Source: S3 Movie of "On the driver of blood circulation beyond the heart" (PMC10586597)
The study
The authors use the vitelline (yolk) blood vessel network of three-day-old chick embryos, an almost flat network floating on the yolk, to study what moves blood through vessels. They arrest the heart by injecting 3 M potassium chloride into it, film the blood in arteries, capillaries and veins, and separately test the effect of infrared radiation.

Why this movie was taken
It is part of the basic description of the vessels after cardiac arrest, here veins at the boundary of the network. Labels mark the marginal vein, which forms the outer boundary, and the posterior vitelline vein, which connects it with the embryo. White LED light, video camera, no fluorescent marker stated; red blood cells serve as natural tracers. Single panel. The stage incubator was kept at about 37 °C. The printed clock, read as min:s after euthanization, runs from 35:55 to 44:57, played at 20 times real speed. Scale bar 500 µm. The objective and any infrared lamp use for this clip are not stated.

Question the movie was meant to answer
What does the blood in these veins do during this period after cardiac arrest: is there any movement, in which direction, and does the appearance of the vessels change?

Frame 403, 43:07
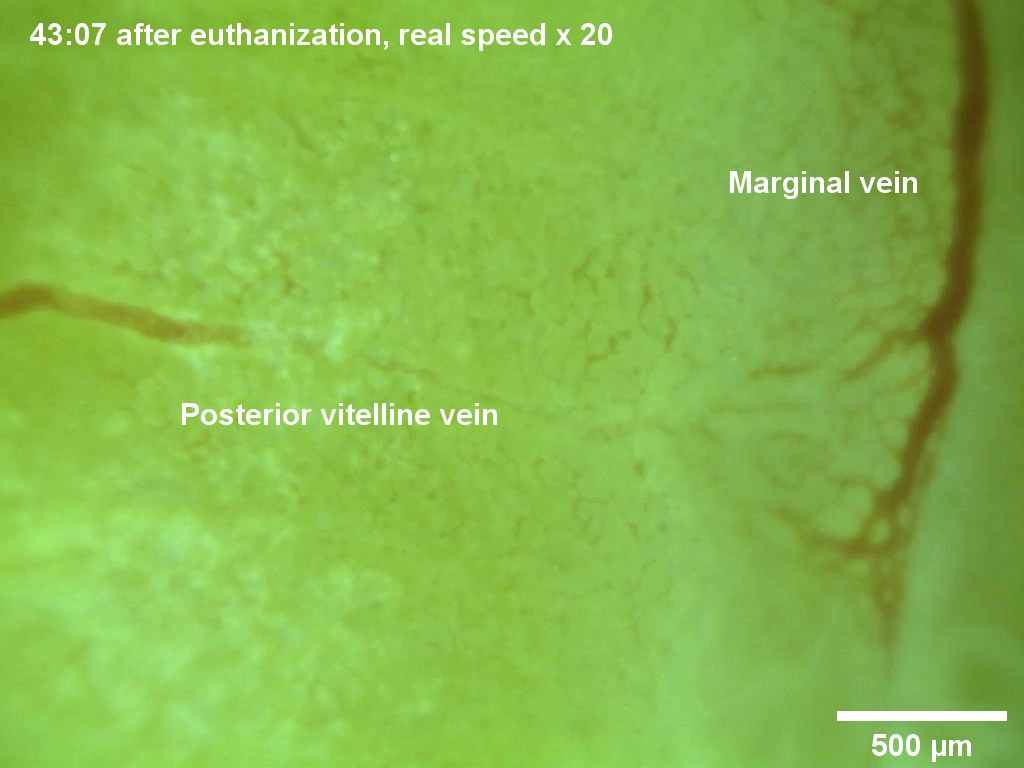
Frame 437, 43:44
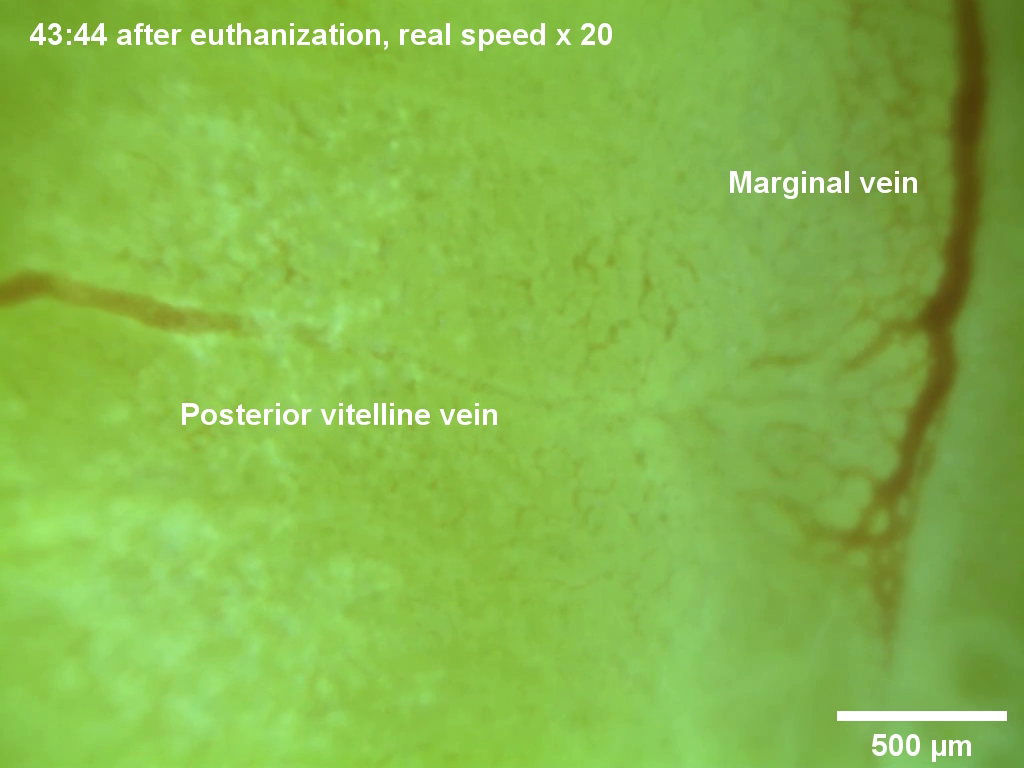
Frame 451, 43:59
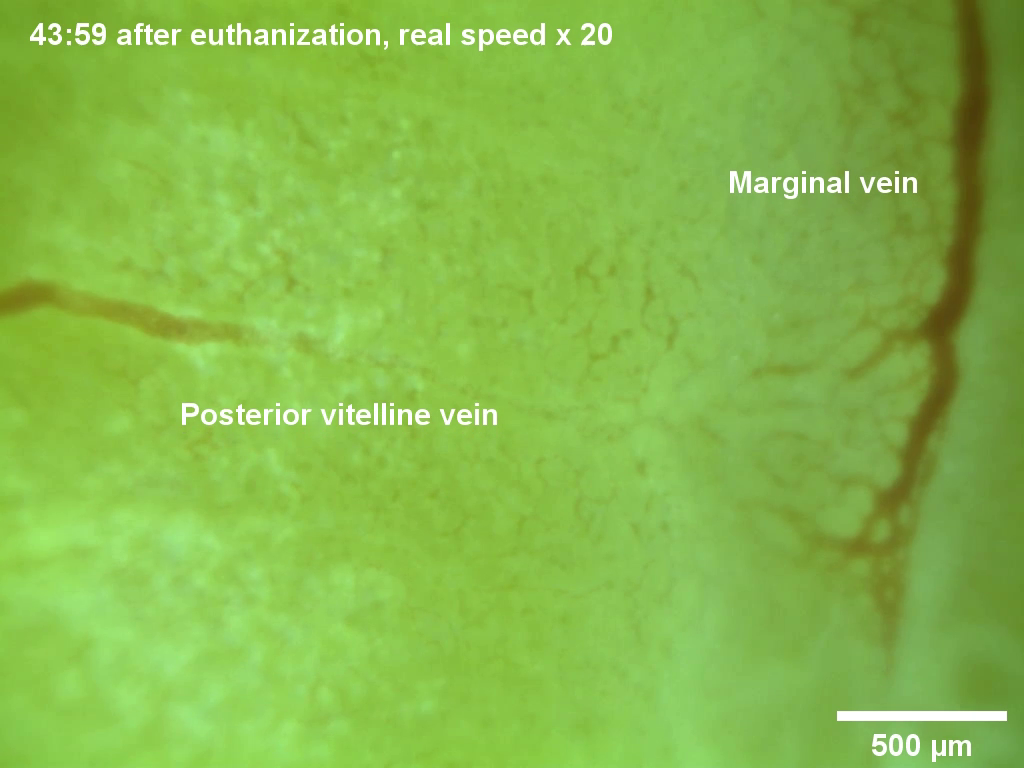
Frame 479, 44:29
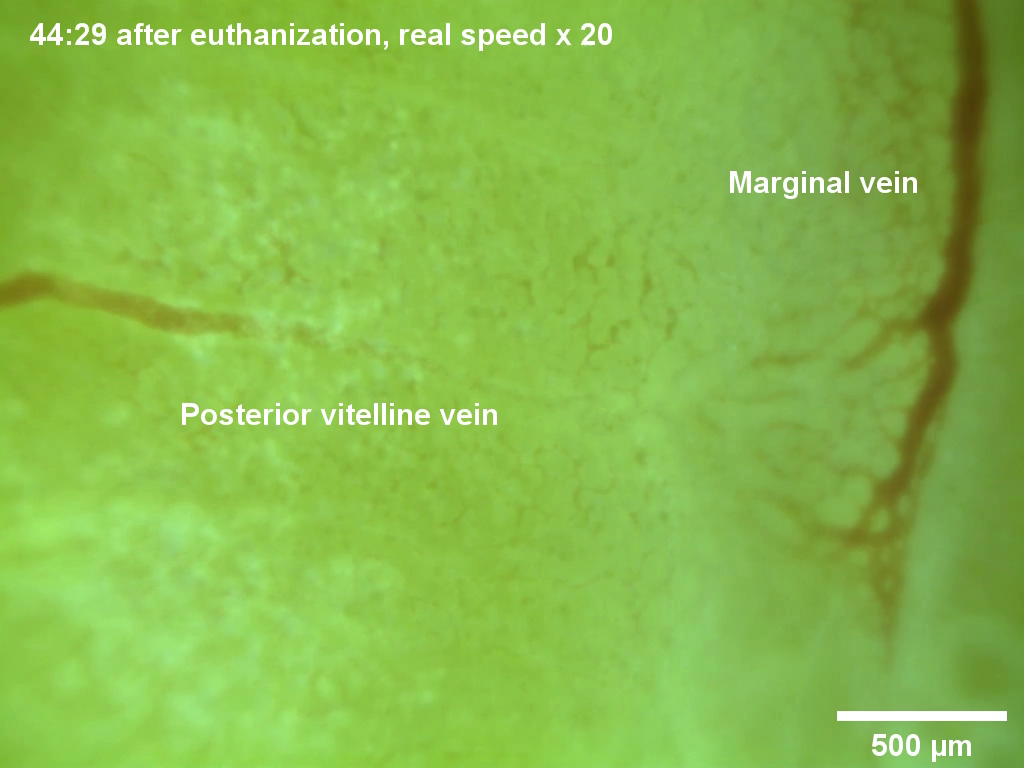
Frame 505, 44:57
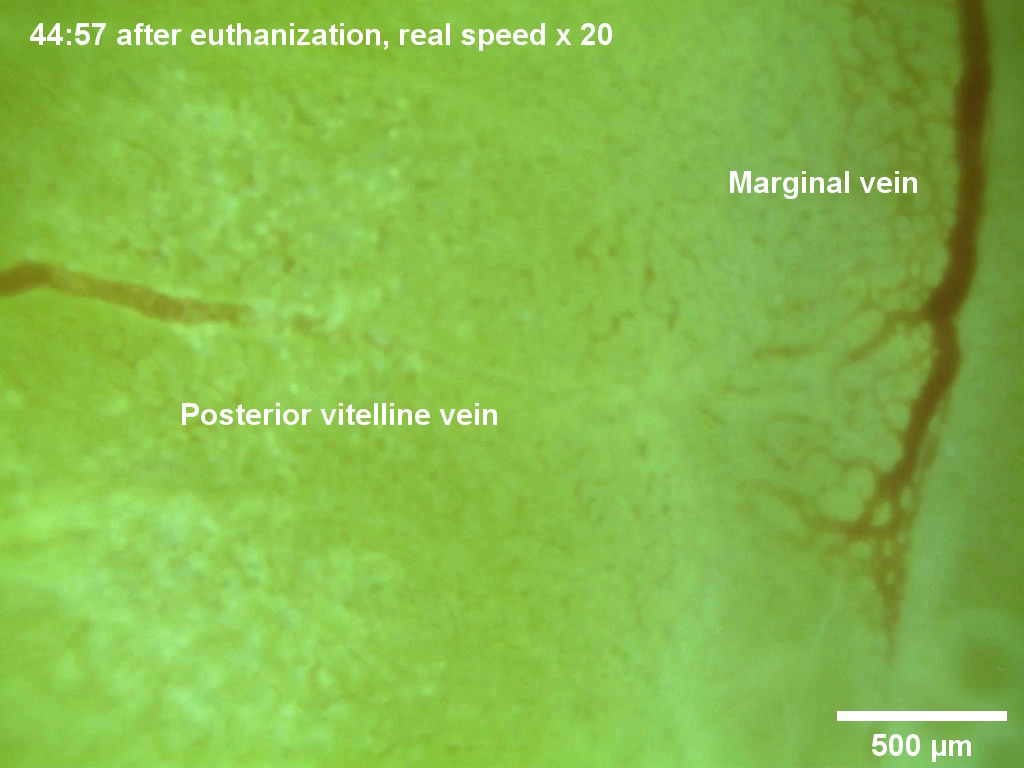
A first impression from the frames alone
Inflow continues into a vein whose downstream half has stopped: where does the volume go?. Frames and notes: from about 43:07 cells in the embryo-side column show no measurable movement (about 0.5 µm/s or less). Sparse cells still travel at about 16 µm/s near the confluence and 3-4 µm/s midway. Established knowledge: in an unbranched, rigid, sealed tube, volume flow must be the same along its length. Inference: the difference must be taken up by seepage through packed cells, diversion into side capillaries (reverse of normal drainage), leakage through the wall, distension, or a very large step in lumen area. A hair-thin upstream channel opening into a column about 60 µm wide could by itself account for much of the speed ratio, so the true lumen width decides whether there is a paradox. If a local sink exists, it could itself be part of what draws the blood.

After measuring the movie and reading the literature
Stalled yolk vein fills with arriving red cells
In one filmed yolk vein of a chick embryo whose heart was stopped, red cells still trickling in slow down and pile up against a stalled, widening column, and this storage could account for roughly half or more of the flow that seems to vanish, although where the plasma goes was not tested.

The decisive tests, a plasma tracer and a visible vessel wall, cannot be done on this movie, and the volume balance closes only partly. All results along the vein come from one vein.

The speed difference is real. In frames 431-500 red cells move at 14-17 µm/s near the confluence, 5-7 at 1184-1272 µm from the embryo-side field edge, 2.75 at about 1000 and 0.75 at 680-828, and the dark column shows no reliable motion. Off-vein strips give no such signal and synthetic streaks are recovered, although not under dense-column conditions. The gradient is not special to these frames: it is present earlier, and tracks bend and stop on a dense column. The column edge moves upstream between frames 141 and 401, then stays near 630 µm while clumps form at about 800-1100 µm. The column widens at 5 of 6 stations, with a steady marginal vein as control.

Does this remove the paradox? Partly. The stream widens as it slows, and before frame 246 this keeps crude flux level down to about 680 µm in 4 of 4 windows. From frame 246 on, flux falls within the moving stretch in 4 of 4 windows, so a wider lumen alone is not enough for the frames in question. Storage helps: the dense column grows by nominally half or more of the inflow through the narrow part in 4 of 5 windows, for example 1,830 +- 790 against 2,200-3,100 µm3/s in frames 431-500. It fails in frames 176-245. Red-cell influx and accumulation agree within a factor of 3 in only 10 of 21 comparisons, mostly with too little accumulation, and column density drops late. Optical width is not lumen width, and flux near the confluence is unreliable.

Moving cells are confined to the vein and rootlets in 3 of 3 maps, so diversion of cells is unsupported. Plasma seepage, wall stretch, plasma leaving by side vessels or the wall, and cells settling remain open. I put storage plus widening as the main explanation at about 0.55.

S1 shows one mid-vein station darkening while cells slow, with few valid matches at the end; S2 slows without clear filling; the gradient itself is testable in 0 of 4 other movies.

The authors wrote to reviewers that the stopped heart is an obstacle 'forcing the blood to accumulate in the veins, and thereby cutting off flow'. The paper does not measure this in S3. What is left as new is a rough measurement of a stated idea. Interest is low.

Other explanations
1. Plasma seeping on through the packed column: plausible as a material share (about 0.5); about 0.6 µm/s superficial flow would carry 2,500 µm3/s (inference). Untested; no tracer.
2. Wall distension against lateral filling of a fixed lumen: column widening seen at 5 of 6 stations; wall not visible. If the lumen was already full of plasma, packing cells is not net volume storage, and the plasma must leave elsewhere.
3. Diversion into side capillaries: no moving cells outside vein and rootlets in 3 of 3 maps. Cell diversion about 0.07; plasma-only diversion not excluded, and the incomplete balances leave room for it.
4. Wall leakage as a sink that draws blood: no direct evidence; about 0.07; not excluded for plasma.
5. Tracking artefact: rejected as main cause by off-vein strip, synthetic streaks and edge controls, but weak inside the dark column.
6. Cells settling or sticking to the vein floor while plasma flows above: about 0.2; clumps after about frame 420 and flux loss before the main face would fit.

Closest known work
PMC10586597, the source, is the only paper opened. Same: blood accumulates in veins behind a stopped heart and cuts off flow. Left as new: only the measurement in one vein of the speed gradient, column widening and a rough, incomplete volume balance.
Not opened, abstracts only: PMC12644377 (volume distributes by compliance without flow); PMC12495131 (zero-flow pressures in pigs after arrest); PMC9803713 (flow through particle clogs). No paper on a red-cell column growing in a post-mortem vein appeared in 6 searches.

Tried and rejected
Whole-frame drift correction alone. A plasma balance tight enough to detect a leak: widths scatter too much. Red-cell balance as a closing test: within a factor 3 in only 10 of 21 station-windows. Synthetic streaks as a limit inside the dark column: texture not comparable. First S1/S2 displacement run stopped on an error and was redone. Side-capillary flow: none seen in 3 of 3 maps.

